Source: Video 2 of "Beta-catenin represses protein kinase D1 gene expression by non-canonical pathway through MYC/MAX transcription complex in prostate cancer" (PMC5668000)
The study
The authors use human prostate cancer cell lines, mouse prostate tissue and public expression data to study how beta-catenin and the transcription factors MYC and MAX relate to PrKD1 expression. They also test cell behaviour with and without 10058-F4 (100 µM), which blocks MYC/MAX interaction.

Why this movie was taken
It is part of the scratch-wound migration assay, as the untreated comparison for inhibitor-treated cells. C4-2 cells, a more invasive LNCaP derivative with low PrKD1 expression, were seeded at 20,000 per well in a 96-well plate, scratched with a wound maker, washed and imaged in an IncuCyte. Single panel, greyscale transmitted-light view, with no fluorescent marker shown. Field 1.70 x 1.27 mm; scale bar 300 µm. Frames are about 2 h apart; the printed clock runs from day 0, 0:00 to day 1, 18:55.

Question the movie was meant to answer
How do the cells and the scratched gap change over about two days without the inhibitor?

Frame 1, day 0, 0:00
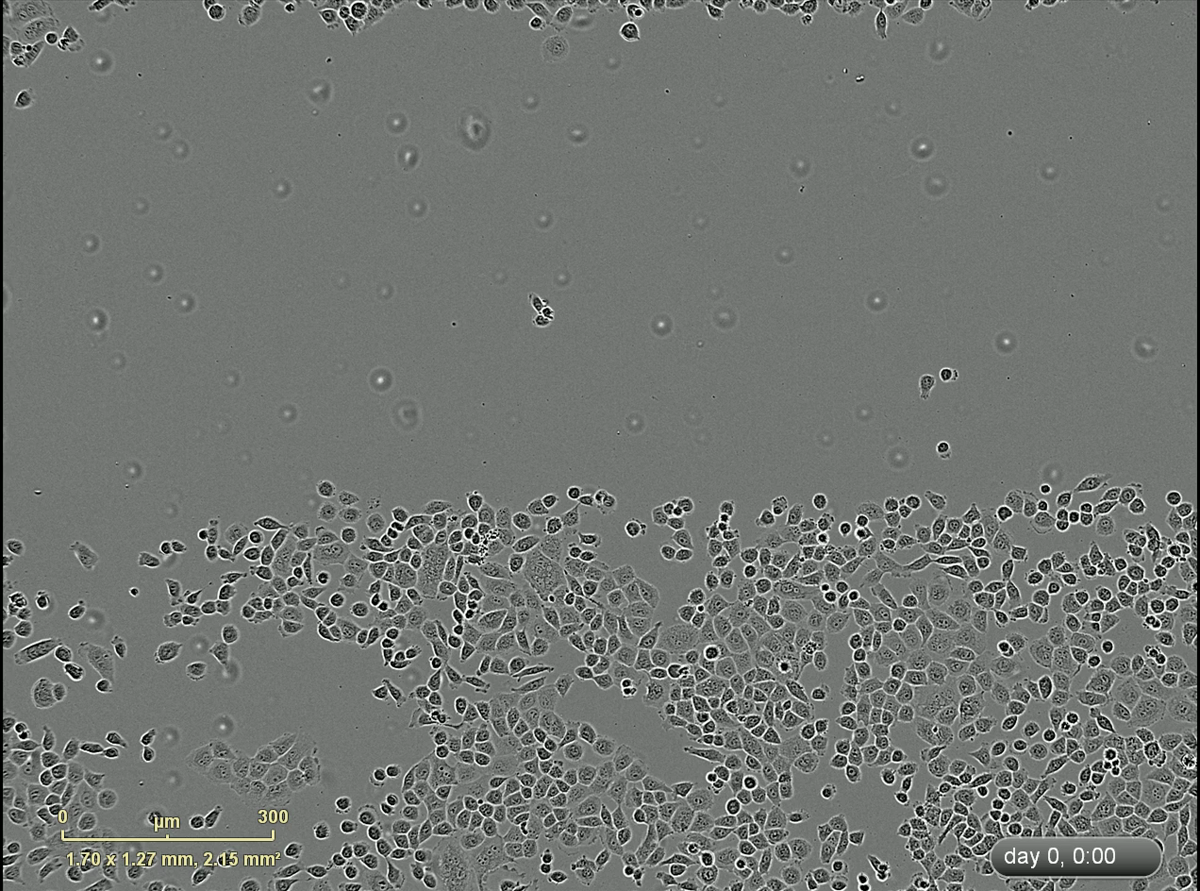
C4-2 prostate cancer cells grow here as a patchy epithelial sheet, and the scratch has just taken away the neighbours of those at its edge. In epithelial cultures generally, a free edge lets cells polarise: Rac-driven actin assembly pushes out lamellipodia, integrins grip the substrate, and myosin pulls the body forward, while cadherin contacts decide whether cells advance as a sheet or singly. PrKD1 is known to restrain motility, partly through cofilin regulation, and to support E-cadherin/beta-catenin adhesion, so its low level in C4-2 should favour movement. The assay asks how far these cells fill the gap, probably with MYC/MAX left active; division could contribute as well as migration.

At time zero the gap is about 0.7 mm wide and almost cell-free, with only a few isolated cells or small clusters left inside. Deeper in the lower sheet, many cells are flat, polygonal and closely apposed, with visible nuclei, whereas many near the margin are small, round and phase-bright. These have probably been loosened by scratching and washing and not yet respread, although some may be mitotic or dying. Few edge cells show a broad protrusion into the gap, so directed migration is not yet evident. Cell-free patches within the sheet give cells other space to spread into.

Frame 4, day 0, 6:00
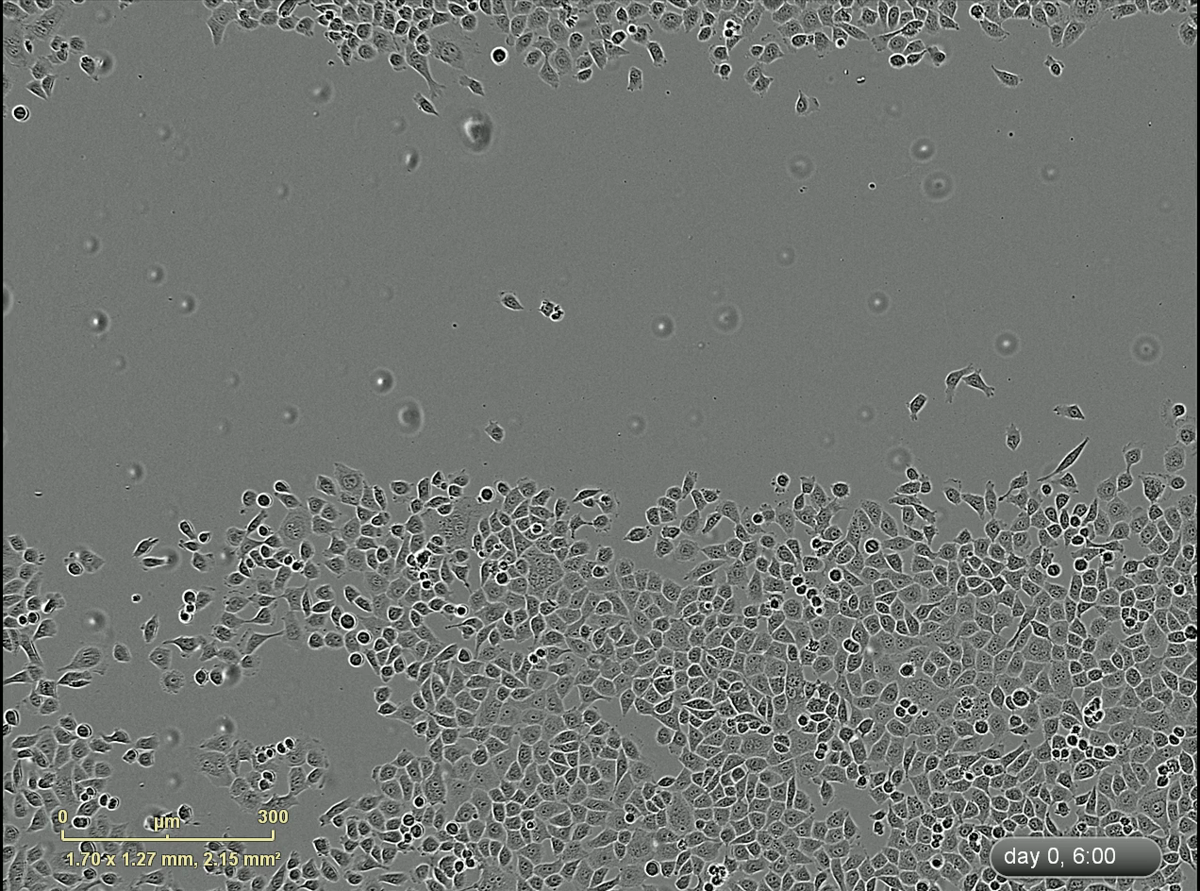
The cells are recovering from the scratch first and invading second. Most of the rounded cells at the lower margin have flattened into polygonal, closely apposed neighbours, which supports the idea that they were loosened rather than dying. Renewed integrin adhesion and actin-driven spreading probably let them rebuild contacts. This enlarges each cell's footprint, so smaller openings inside the lower sheet shrink within hours, although the large patch on its sparse side stays open.

The gap has narrowed to roughly 0.6 mm. The upper margin advances several tens of micrometres and the lower margin less, so part of this early gain could be respreading and filling from behind. Real locomotion is now visible too: elongated cells point into the gap, a few stand ahead of the edge, and one has left the small central cluster. This loose, ragged front suggests weak coupling between leaders, consistent with low PrKD1 but not proof of it. Scattered bright round cells and doublets suggest some division.

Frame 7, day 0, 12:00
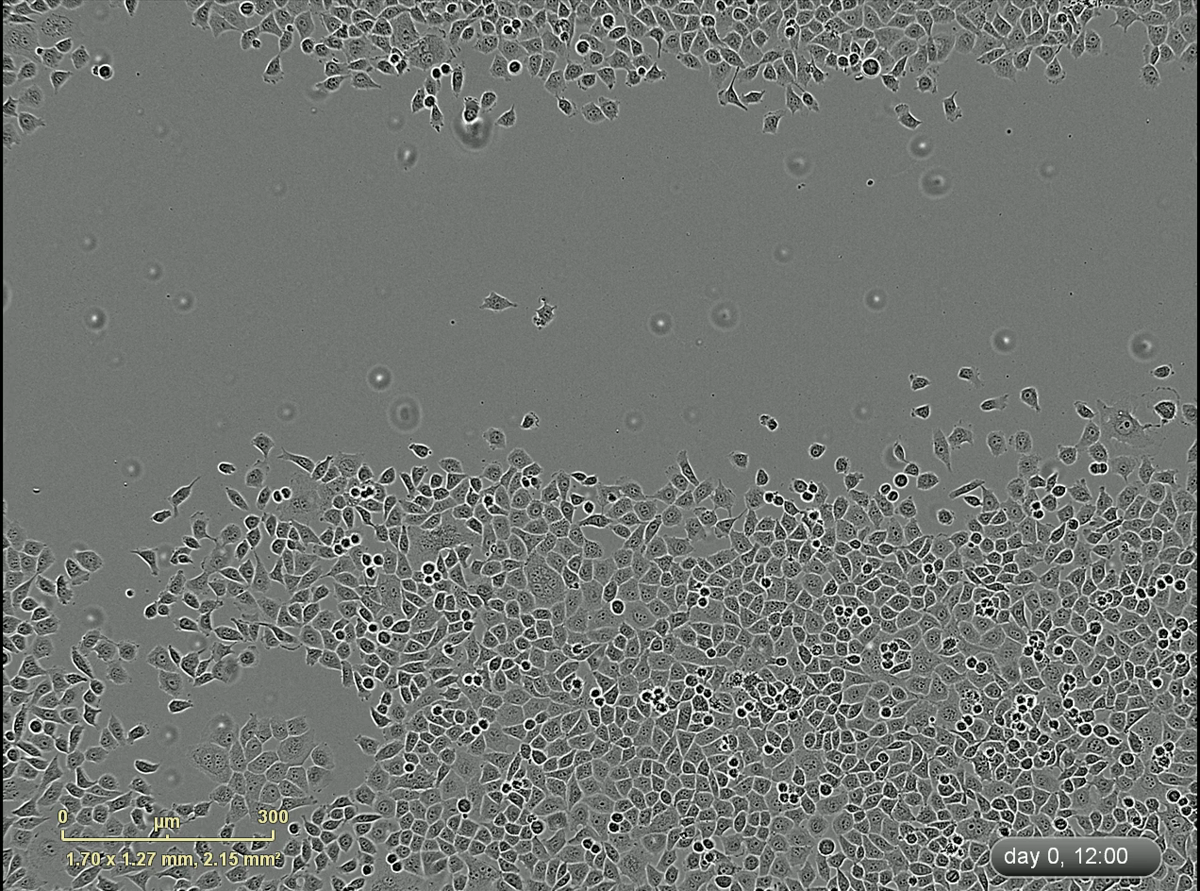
The cells are now both filling the sheet and crawling into the gap, and division is contributing clearly. Bright doublets and groups of rounded cells have multiplied through the lower sheet, most probably new daughters not yet respread. One spindle-shaped scout ahead of the lower margin had rounded into a doublet by 8:00, then apparently became two spread cells, so invading cells seem to divide without returning to the sheet. Rough, granular clusters could instead be dying or poorly attached cells.

The gap has narrowed to roughly 0.5 mm, with the upper margin again advancing more than the lower. Smaller openings in the lower sheet have closed, so spreading and growth are partly absorbed there. The front stays loose: scouts have separated from it, and one has flattened into a broad, ruffled lamella, probably Rac-driven actin assembly. The isolated central cell repeatedly changes shape yet gains little ground, suggesting that protrusion without stable polarity produces poor net migration.

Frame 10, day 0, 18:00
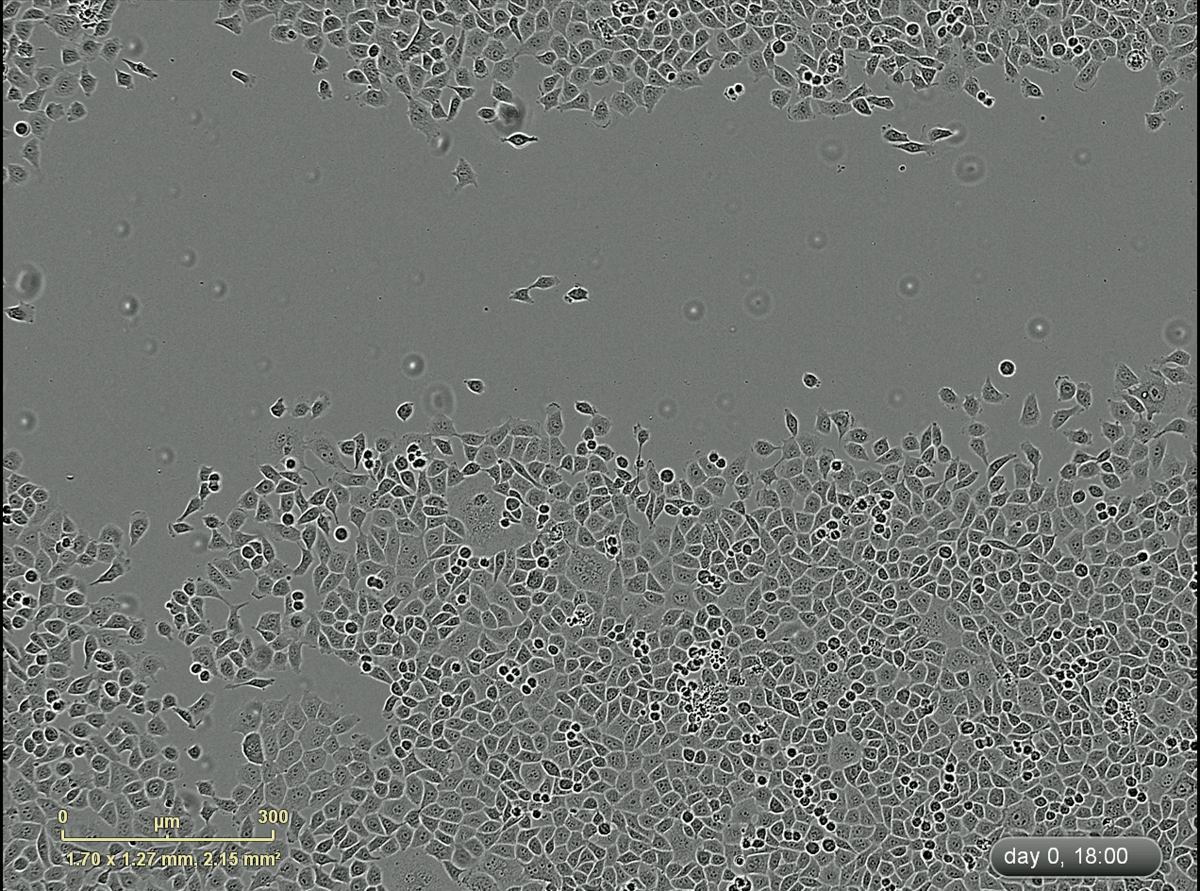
The lower front now advances mainly because the dense sheet catches up with its scouts. Allowing for a small field shift at 18:00, the gap has narrowed to about 0.45 mm, yet most cells ahead of the lower margin gained little ground while neighbours filled in around them, including beside the ruffled cell. Crowding and division probably supply this push. The persistent opening in the lower sheet has shrunk, and its island has joined the surrounding cells.

The central cell apparently divided between 16:00 and 18:00, leaving two spindle-shaped cells in contact. Its granular neighbour stayed put. Ahead of the upper margin, cells stretched into long spindles at 16:00, then shortened, consistent with cycles of protrusion and myosin-driven retraction.

One rough cluster has broken into fine granules, making death there more likely. Near the lower margin, a giant cell has spread wider but moved only slightly; it may be multinucleate, through failed cytokinesis or fusion.

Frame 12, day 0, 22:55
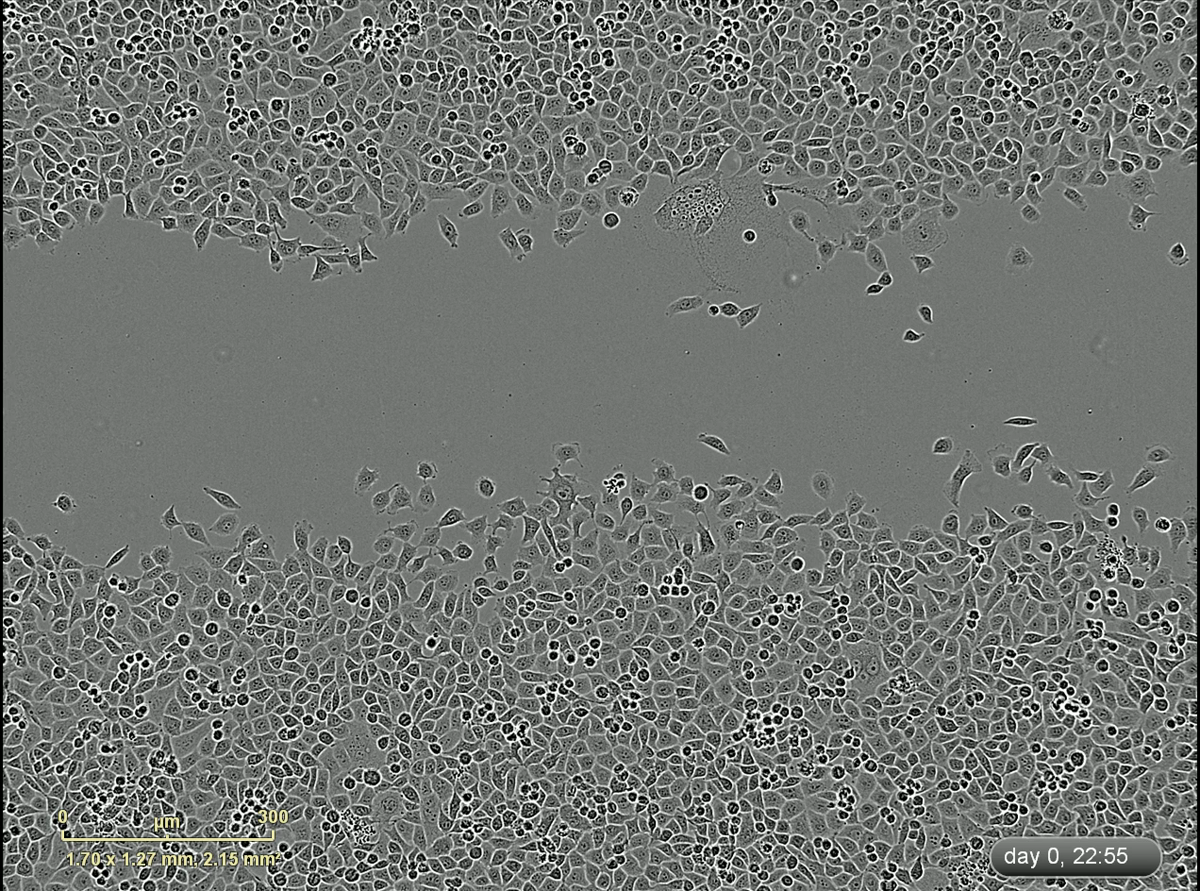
The cells are still invading as loose scouts ahead of dense sheets, but closure cannot be measured across this interval. Until 19:48 the same cells are recognisable: beside the two daughters, their ragged, debris-bearing neighbour now gives way to two spread cells, making a loose chain of four, so it was alive and probably divided. By 22:55 that chain and the open patch in the lower sheet are gone and the upper sheet is far deeper, too much for three hours of migration, so the imaged field has most likely changed.

In this field the gap is a little under 0.4 mm wide. Spindle-shaped and fan-shaped cells lead both margins, some separated from the sheet, so loose cohesion is not peculiar to the first area. Many rounded doublets and clusters sit within both sheets, consistent with continuing division. At the upper margin, a giant cell has spread a very thin lamella over roughly 250 µm. At its centre lie at least twenty rounded bodies, each with a dark spot like the nucleoli of neighbouring cells, so it is most probably multinucleate; failed cytokinesis or fusion could each produce that.

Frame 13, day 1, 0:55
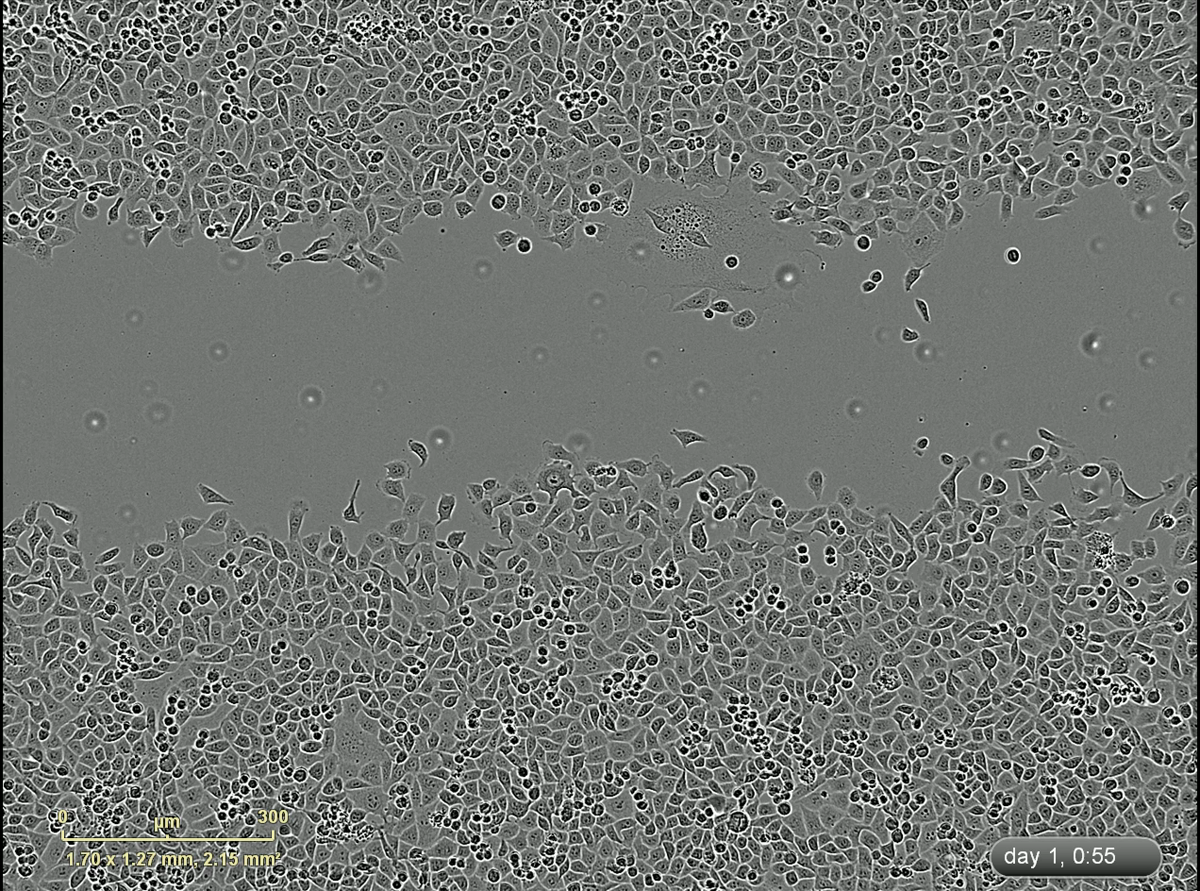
The two sheets are again closing the gap slowly, mostly by filling in behind cells that had already gone ahead. The same giant cell and scouts can be followed, so this field is now comparable: the gap has lost only a few tens of micrometres and is about 0.36 mm wide. Along the lower margin, several formerly separate scouts now have the sheet close behind or touching them. Others have stretched out and met one another, leaving cell-free pockets between them. Their lead is therefore not growing steadily, which suggests poorly persistent crawling backed by spreading and probably crowding.

The giant cell's nuclear cluster has moved roughly 30 µm into the gap while smaller cells fill in behind it, so it is motile despite its size. Ahead of the upper margin, a flat scout has become round and phase-bright, with a bar across its middle like a metaphase plate, so it is most probably in mitosis. Doublets remain numerous in both sheets, so division probably still supplies cells.

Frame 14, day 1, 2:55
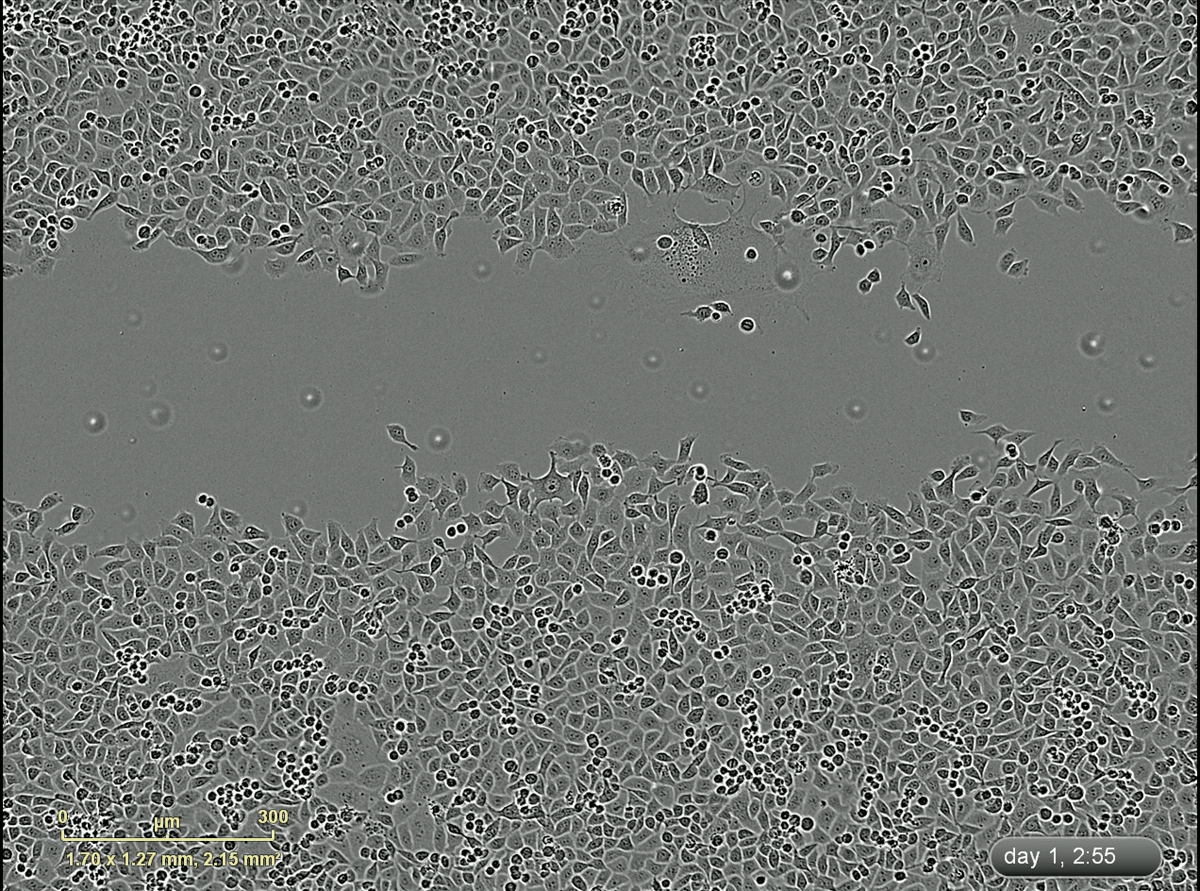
The lower sheet is now moving forward as a body as well as filling in behind its scouts. Granular clusters that appear to be the same ones, lying up to about 200 µm behind the margin, have shifted roughly 15-25 µm toward the gap, and many cells behind the front now stretch in that direction. Crowding could push them, while cadherin-linked front cells could pull them. This suggests that loose cohesion at the edge coexists with mechanical coupling deeper in. Scouts along the lower margin gain only modest ground as neighbours close up. The gap is roughly 0.35 mm wide.

The rounded scout ahead of the upper margin has become two spread cells side by side, so mitosis was the right reading. Daughters therefore respread within two hours inside the gap. Another flat scout, beyond the giant cell, has now rounded up. The giant cell's centre has moved another 30 µm or so, and an arc-shaped space has opened behind it, probably because its rear detached and contracted.

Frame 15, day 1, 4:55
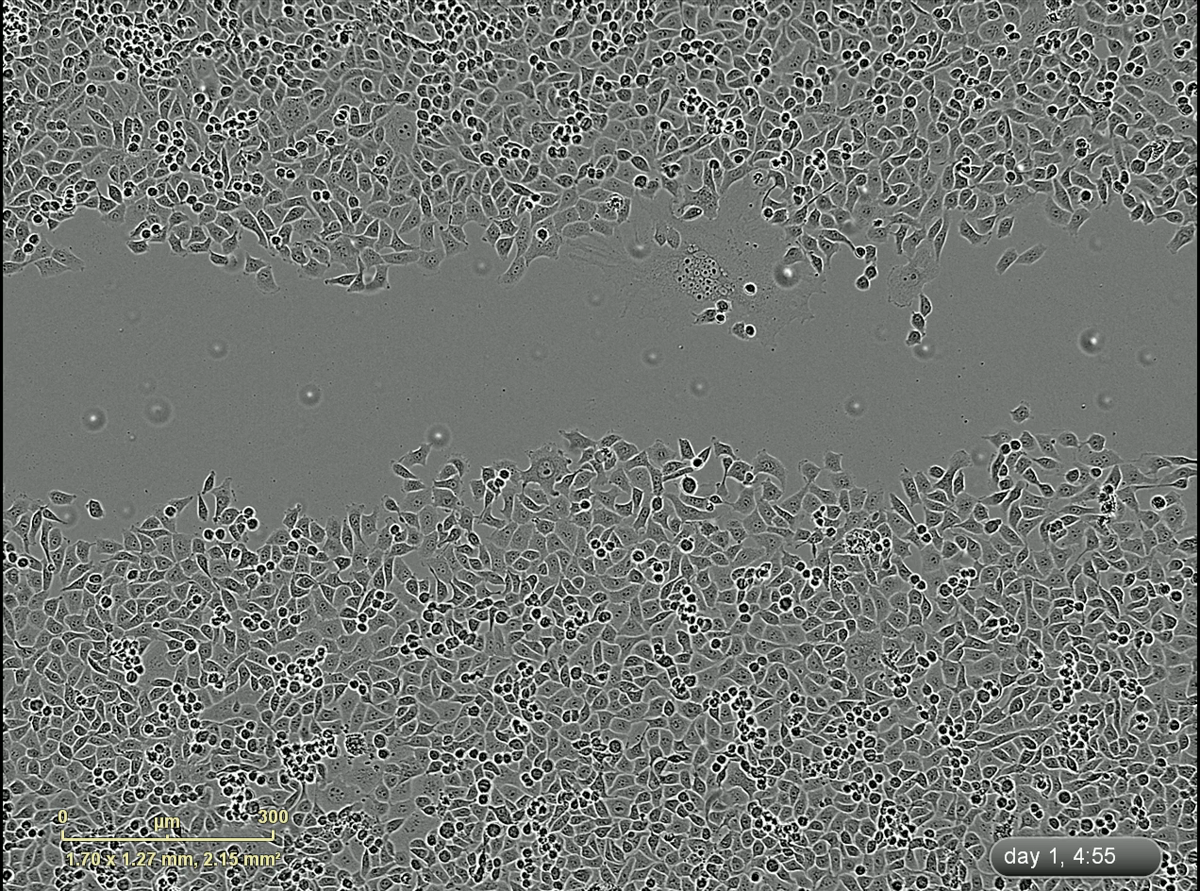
The lower sheet is still flowing into the gap as a coupled body, and probably faster than before. Two granular clusters just behind its margin have moved roughly 30 µm toward the gap, whereas features about 250 µm deep appear to have shifted only about 10 µm. Displacement that builds up toward the front fits either traction from leading cells or expansion by division within the sheet, so it does not separate the two. Pockets among the scouts have filled in, and one leading scout has lost its lead. The gap is now about 0.3 mm wide.

The rounded scout beyond the giant cell is now a doublet, again confirming mitosis inside the gap. The earlier pair of daughters has lengthened but still touches end to end, so their contact survives as they spread, while neighbouring scouts have lined up into a short chain. The giant cell's centre has advanced further than in the previous interval, by roughly 40 µm. The arc-shaped space behind it has largely closed, so that opening was transient.

